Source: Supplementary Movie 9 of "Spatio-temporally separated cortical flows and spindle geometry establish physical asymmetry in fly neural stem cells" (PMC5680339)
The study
The authors film neuroblasts (neural stem cells) from third-instar Drosophila larval brains, which normally divide into two siblings of different size, and test how cortical non-muscle Myosin II and the mitotic spindle bear on that size difference.

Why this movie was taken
It is a manipulation experiment. The neuroblast is from a sqh mutant larva (sqh encodes Myosin's regulatory light chain) carrying Sqh::GFP, so that the Myosin is GFP-tagged. It also expresses ALD-RockCA::VhhGFP4: a constitutively active Rho kinase domain fused to a GFP-binding nanobody and to Inscuteable's apical localization domain, designed to bias Myosin activity to the apical cortex. Left panel: Sqh::GFP (Myosin) in white. Right panel: merge, Myosin green and Cherry::Jupiter (microtubules) red. The poles are not labelled in the frames. Printed clock 0 to 865.53 s, 60 frames, so about 15 s apart. Scale bar 5 µm.

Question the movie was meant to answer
When active Rho kinase is targeted to the apical cortex, how is Myosin distributed around the cortex over time, how does each side of the cell change shape, and what are the relative sizes of the siblings?

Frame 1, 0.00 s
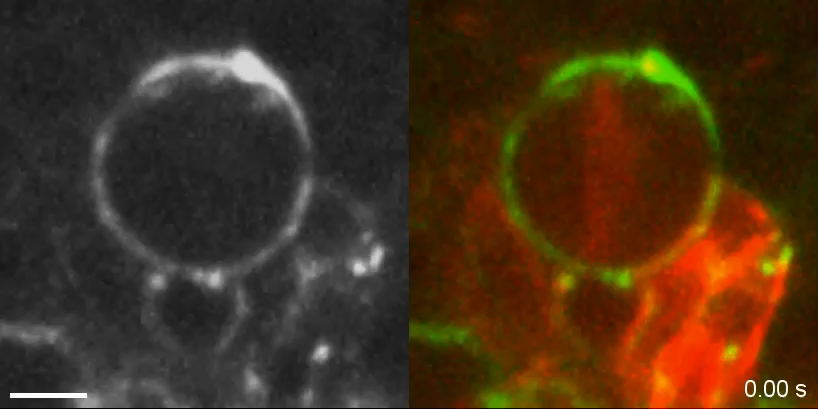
This dividing neuroblast is a neural stem cell whose two siblings normally differ in size: a large apical neuroblast and a small basal ganglion mother cell. Other work shows that the rounded mitotic cortex carries Myosin fairly evenly, and that at anaphase onset Myosin leaves the apical cortex first, flowing toward the future furrow, and leaves the basal cortex only later. The softened apical side can therefore expand under internal pressure before the still-contractile basal side does, while the asymmetric spindle also helps place the furrow. Here, constitutively active Rho kinase, which phosphorylates Myosin's regulatory light chain, is aimed at the apical cortex to test what happens if contractility is held there. Its nanobody also binds Sqh::GFP, so it may tether Myosin as well as activate it.

The neuroblast is now round, about 14 µm across and unfurrowed, and Cherry::Jupiter shows a faint spindle spanning it, so it is probably in metaphase. Myosin lines the whole cortex but is already polarized, with a thick, bright crescent capping one spindle pole. That cap is probably apical: it is where the construct should act, and small cells, probably earlier progeny, cluster against the opposite side, some rich in microtubules. The cap has not yet visibly deformed the cell.

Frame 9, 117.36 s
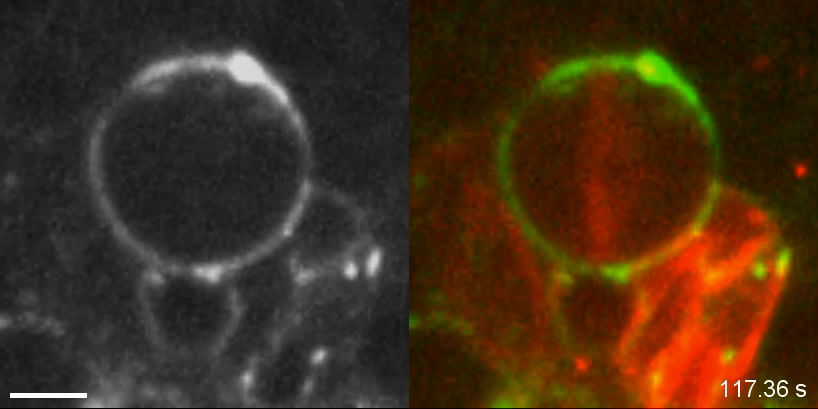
The neuroblast is still holding in probable metaphase: over about two minutes it stays round and about the same size, with no furrow, and the faint Cherry::Jupiter spindle still spans the cell and points toward the Myosin cap without separating into two halves.

The cap itself is strikingly stable. Its thick crescent and the dense clump at one shoulder keep their place and extent, while the rest of the cortex keeps a thinner, continuous Myosin layer. In other cells cortical Myosin typically exchanges within tens of seconds, so such a fixed pattern suggests that Myosin is continually replenished or retained there, probably by local Rho kinase activity, nanobody tethering, or both. These frames cannot separate the two.

Extra Myosin at one pole has not been enough to squeeze that side inward. Probably the rest of the cortex is still tense enough to balance the internal pressure, so any mechanical imbalance may emerge only when cortical tension is redistributed at anaphase.

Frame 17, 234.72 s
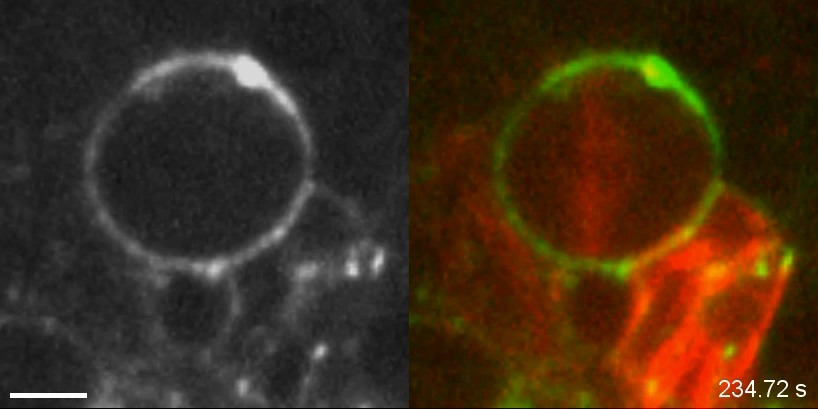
The neuroblast is still in probable metaphase nearly four minutes into the movie: the Cherry::Jupiter spindle keeps its orientation toward the Myosin cap, its halves have not separated and no furrow has formed. Its uneven brightness from frame to frame probably reflects the spindle shifting in and out of the imaged plane.

The one hint of mechanical change is slight. The cell has become about 3% wider across the spindle axis and barely 1% shorter along it. Tension from the cap could contribute, but a small tilt or focus drift could produce the same outline, so this is not yet evidence of apical constriction.

The cap and its dense clump persist. The basal cortex beside the small neighbours has not lost Myosin either; its layer is about a quarter stronger than at the start, although some of that signal may be neighbours' cortex coming into focus. Neither pole has therefore been cleared, and the cell has not begun the cortical relaxation that normally accompanies anaphase, so whether the capped side can expand is untested.

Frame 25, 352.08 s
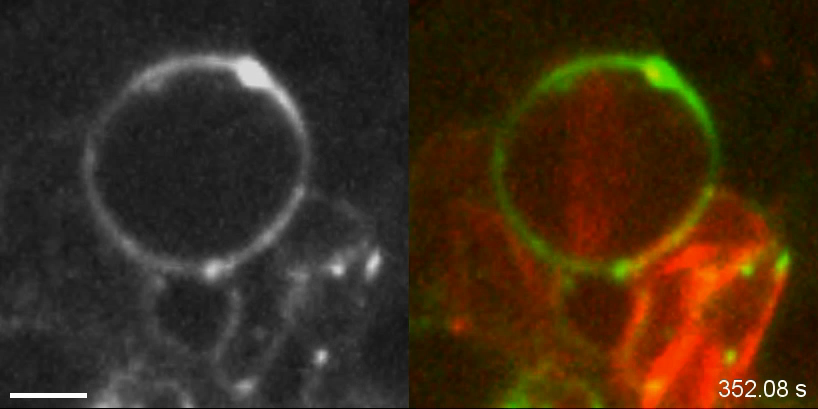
The neuroblast's spindle probably enters anaphase late in this interval, while its cortex is still in the metaphase state. Until about 293 s Cherry::Jupiter marks a single spindle-shaped array tapering toward the cap and the basal side. From about 308 s the middle of the array dims and its two densest regions move apart toward opposite poles, from roughly 4.5 to 9 µm by 352 s, as expected when kinetochore fibres shorten and carry chromatids poleward. A spindle leaving the imaged plane would dim, but would not so readily part into two halves. Without a chromosome marker, the stage remains an inference.

The cortex has not responded yet. The apical Myosin cap and its clump persist, the basal layer and its small focus beside a neighbour keep their strength, the equator gains no Myosin and no furrow is visible. In normal neuroblasts apical Myosin begins to clear about 15 s after anaphase onset and basal Myosin about 45 s later [PMC10331462], so the cap is probably already being held past its usual time of release.

The slight widening noted at 234.72 s has largely reversed, so it was not the start of progressive apical constriction. With no cleared cortex on either side, tension elsewhere and internal pressure probably still balance the cap.

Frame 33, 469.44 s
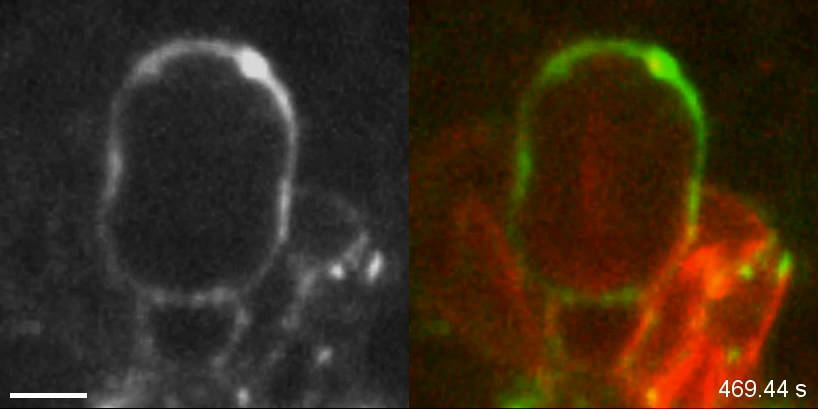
The neuroblast's cortex now follows its spindle into anaphase, with the usual order of relaxation reversed: the basal side yields first while the apical cap stays loaded with Myosin. The cell is nearly round until about 381 s, then lengthens from roughly 14 to 16.5 µm as it narrows. The basal pole leads and travels farther, pressing into the small neighbour beneath it, while the capped pole advances less.

Basal Myosin starts to thin at about 396 s, roughly 75–90 s after the spindle halves began to part, and falls to just over half its earlier level as its focus spreads out. That is not far from the normal delay of about 60 s for basal clearing [PMC10331462]. What is missing is the earlier apical step: the cap and clump persist. The construct has therefore probably blocked apical release rather than hastened basal release.

Myosin thickens by about half on both flanks, with a slight dent on one side, marking the start of a furrow near mid-cell. This probably reflects both cortical flow and Rho activation by the spindle. Cherry::Jupiter has resolved into a narrow axial bundle, probably the forming central spindle, and a separate density at the basal spindle pole.

Internal pressure is probably pushing out the softer basal cortex, as expected if retained Myosin keeps the apical side stiff. Pushing by the elongating spindle could contribute. Sibling sizes are not yet settled.

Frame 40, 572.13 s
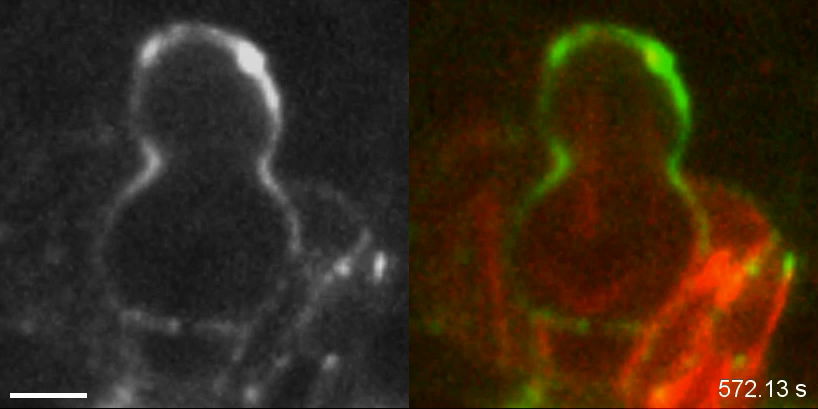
The neuroblast is now in cytokinesis, and its size asymmetry is developing in reverse: the capped, probably apical side shrinks while the basal side swells. The furrow narrows steadily from about 11.5 to 7 µm. Meanwhile the capped lobe narrows from roughly 12 to 9.5 µm and the basal lobe rounds up to nearly 13 µm, flattening the small neighbour beneath it.

Myosin stays high on the cap, where a second clump brightens on the opposite shoulder, and it concentrates in the furrow. The basal cortex and one apical flank fade. Because the neck is still open, the stiff cap and tightening furrow are probably driving cytoplasm into the softer basal lobe; pressure-driven flow itself is not visible. Both poles move outward, the basal one farther, so the cap limits expansion without stopping elongation.

A thin Cherry::Jupiter bundle, probably the central spindle, runs through the neck. An arc of microtubules has also spread inside the basal lobe from the position of the basal spindle pole, just under 2 µm beneath the cortex, so it is probably the basal aster; no matching arc is seen beneath the cap in this plane. The furrow began near mid-cell and has stayed there while the two lobes diverge, so unequal expansion, more than an off-centre starting position, is making the size difference. Spindle cues could still contribute.

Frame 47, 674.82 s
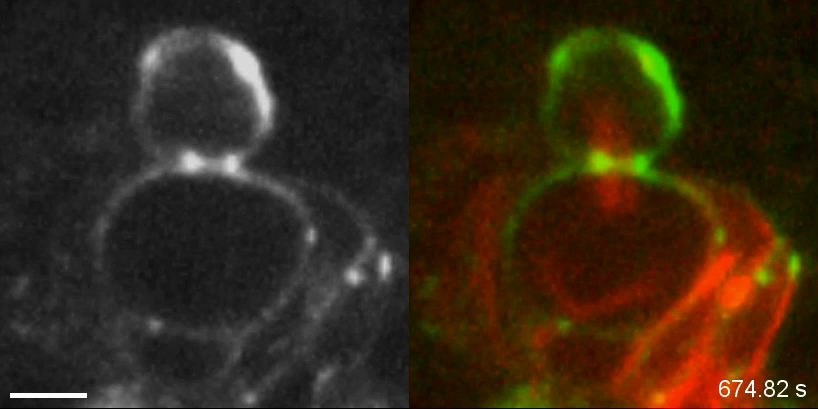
The neuroblast is nearing the end of furrowing, and its reversed size asymmetry is being locked in as the passage between the siblings closes. The contractile ring narrows from about 7 to 2.5 µm at a nearly constant rate of roughly 2.5 µm per minute, and Myosin condenses into two bright foci, the ring in cross-section, with signal now bridging them.

The capped, probably apical lobe shrinks to about 9 µm across while the basal lobe widens from 13 to 14 µm. Basal growth is mainly sideways, perhaps because the neighbour beneath resists it. The capped pole no longer advances and even retreats slightly, so elongation on that side has ended. With Myosin still dense on both shoulders of the cap, though thinner between them, and sparse basally, unequal tension probably kept pushing cytoplasm basally while the neck was open.

Several Cherry::Jupiter strands in the neck draw together and brighten into a short, dense bundle through the ring, probably the central spindle being compacted toward a midbody. The probable basal aster persists as an arc inside the larger lobe. These markers show size inversion, not whether sibling fate is also reversed.

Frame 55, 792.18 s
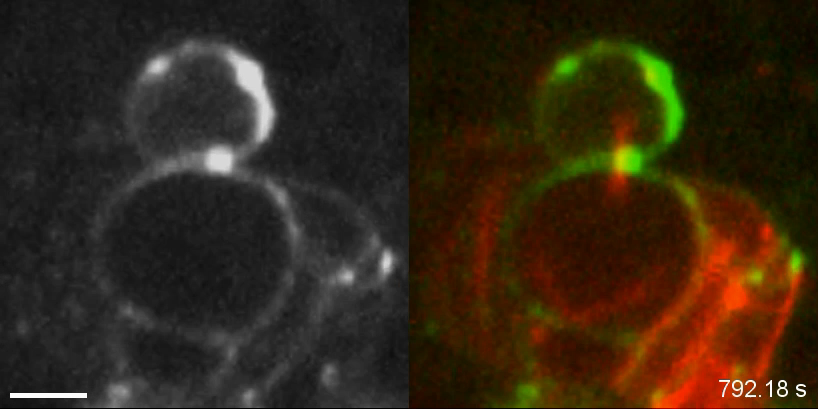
The neuroblast has finished furrow ingression, leaving two siblings of inverted size, now probably joined only by a narrow midbody bridge. The two ring foci merge by about 720–735 s into one Myosin plug that compacts to roughly 2 µm, closing mostly from the side opposite the heaviest cap. Cherry::Jupiter narrows to a thin stalk through it, consistent with a central spindle bundled into a midbody. Abscission is not visible.

Size transfer has largely ended. The capped, probably apical sibling shortens from about 8.5 to 7.5 µm but widens slightly to about 9.5 µm, while the basal sibling narrows from 14 to 13 µm and becomes taller. Both sections stay within about 5% of their earlier area, so each is probably rounding or settling against the other rather than exchanging much cytoplasm.

Myosin still loads one shoulder of the cap and stays sparse between its clumps. The opposite flank, also thinly coated, bulges outward, as expected where tension is lower. On the basal sibling Myosin strengthens only on the side of the bridge below the heavier cap and fades on the other. That could be local recovery of tension, but a neighbour's cortex lies against part of that side, so general recovery is not shown.

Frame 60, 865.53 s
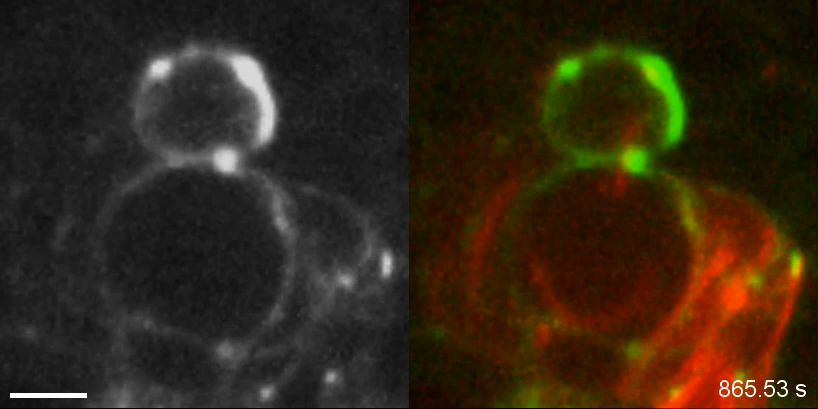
The two siblings are settling into their final, inverted sizes. The capped, probably apical sibling stays about 9 µm across but flattens from about 7.5 to 7 µm, its section shrinking by nearly a tenth, while the basal sibling rounds slightly, narrowing from about 13 to 12.5 µm with little change in area. Rotation or focus drift could explain so small a loss as well as a last transfer of cytoplasm. If both are roughly symmetric about the division axis, the basal one holds about three to five times the volume, depending on whether the thick cap is counted.

Myosin builds up over much of the capped sibling: its second clump brightens, the cortex between the clumps thickens, and the thinly coated flank becomes a clearer rim as its bulge draws in slightly, so tension there is probably recovering. The heavy cap outlasts furrowing, consistent with continued local activation, tethering, or both.

The Myosin plug persists, but the Cherry::Jupiter stalk through it fades by nearly half. Bridge microtubules may be disassembling or leaving the imaged plane; abscission is not visible.

Across the movie, persistent cap Myosin, earlier basal expansion and capped-lobe shrinkage support unequal cortical tension inverting sibling size. Spindle position could still contribute, and apical identity remains inferred.

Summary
Cortical Myosin sets how strongly each side of a dividing cell resists internal pressure. This neuroblast carried a Myosin cap over its probable apical pole from 0 s, yet stayed nearly round until about 381 s, so enrichment alone did not deform it while the rest of the cortex remained tense. The spindle halves began to part at about 308 s, probably marking anaphase onset. The cap was not released, but basal Myosin thinned from about 396 s, close to its normal delay, and by 469 s the basal pole had moved outward farther than the capped pole, as a shallow furrow formed near mid-cell. Between about 470 and 675 s, the furrow narrowed from about 11.5 to 2.5 µm, the capped lobe shrank to about 9 µm across and the basal lobe widened to about 14 µm. Unequal tension probably pushed cytoplasm basally through the open neck. The ring closed into a Myosin plug by about 720–735 s, around a probable midbody. By 866 s, the siblings had nearly settled at inverted sizes, still possibly linked by an unsevered bridge.

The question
The movie answers clearly for Myosin, shape and size, but only partly for cause. Myosin stayed on the capped cortex throughout (0–866 s), fell to just over half basally during anaphase (396–469 s) and gathered in the furrow (396–675 s). The basal side expanded first and farther; the capped side lengthened somewhat, then shrank. Because the furrow began near mid-cell, most of the size difference arose from unequal expansion while the neck was open. At 866 s the capped sibling is about 9 by 7 µm and the basal one about 12.5 µm across, roughly three to five times the volume if both are symmetric about the division axis. In wild-type neuroblasts Myosin leaves the apical cortex first and the furrow is pushed basally [PMC4544045], so the normal size order is inverted if the cap is apical, which no marker here confirms. Spindle contribution and kinase activity versus tethering remain unresolved.

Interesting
The ring finishes closing off-centre, mostly from the side opposite the heaviest cap, leaving the plug beneath that heavier side (675–866 s). Uneven cortical tension may bias closure, but in one of the study's wild-type neuroblasts apically labelled Myosin also collapses to one side of the neck, so the cap may not be needed. The asymmetry is fairly certain in this plane, its cause uncertain; end-on ring imaging and local laser ablation of the cap could test it.

The cap resolves into clumps with thinner cortex between them (by about 675 s), and a thin flank bulges after closure; Myosin then returns to both as the bulge draws in (792–866 s). Contractile Myosin may be coalescing, leaving weak patches that recover. I am moderately sure of the pattern; Myosin FRAP with an actin marker, and a nanobody fused to inactive kinase, could separate turnover from tethering.

A Cherry::Jupiter arc spreads from the basal spindle pole (from about 470 s) and still cups the basal side of the larger sibling at 866 s, inside its Myosin outline, with no matching arc under the cap. It is probably the basal aster. Normal neuroblasts nucleate astral microtubules unequally [PMC4554919], so it would be interesting to know whether aster size follows the room available or polarity. I am fairly sure the arc is inside the cell, but an apical aster could lie outside this plane; centrosome and polarity markers in full z-stacks would settle both.

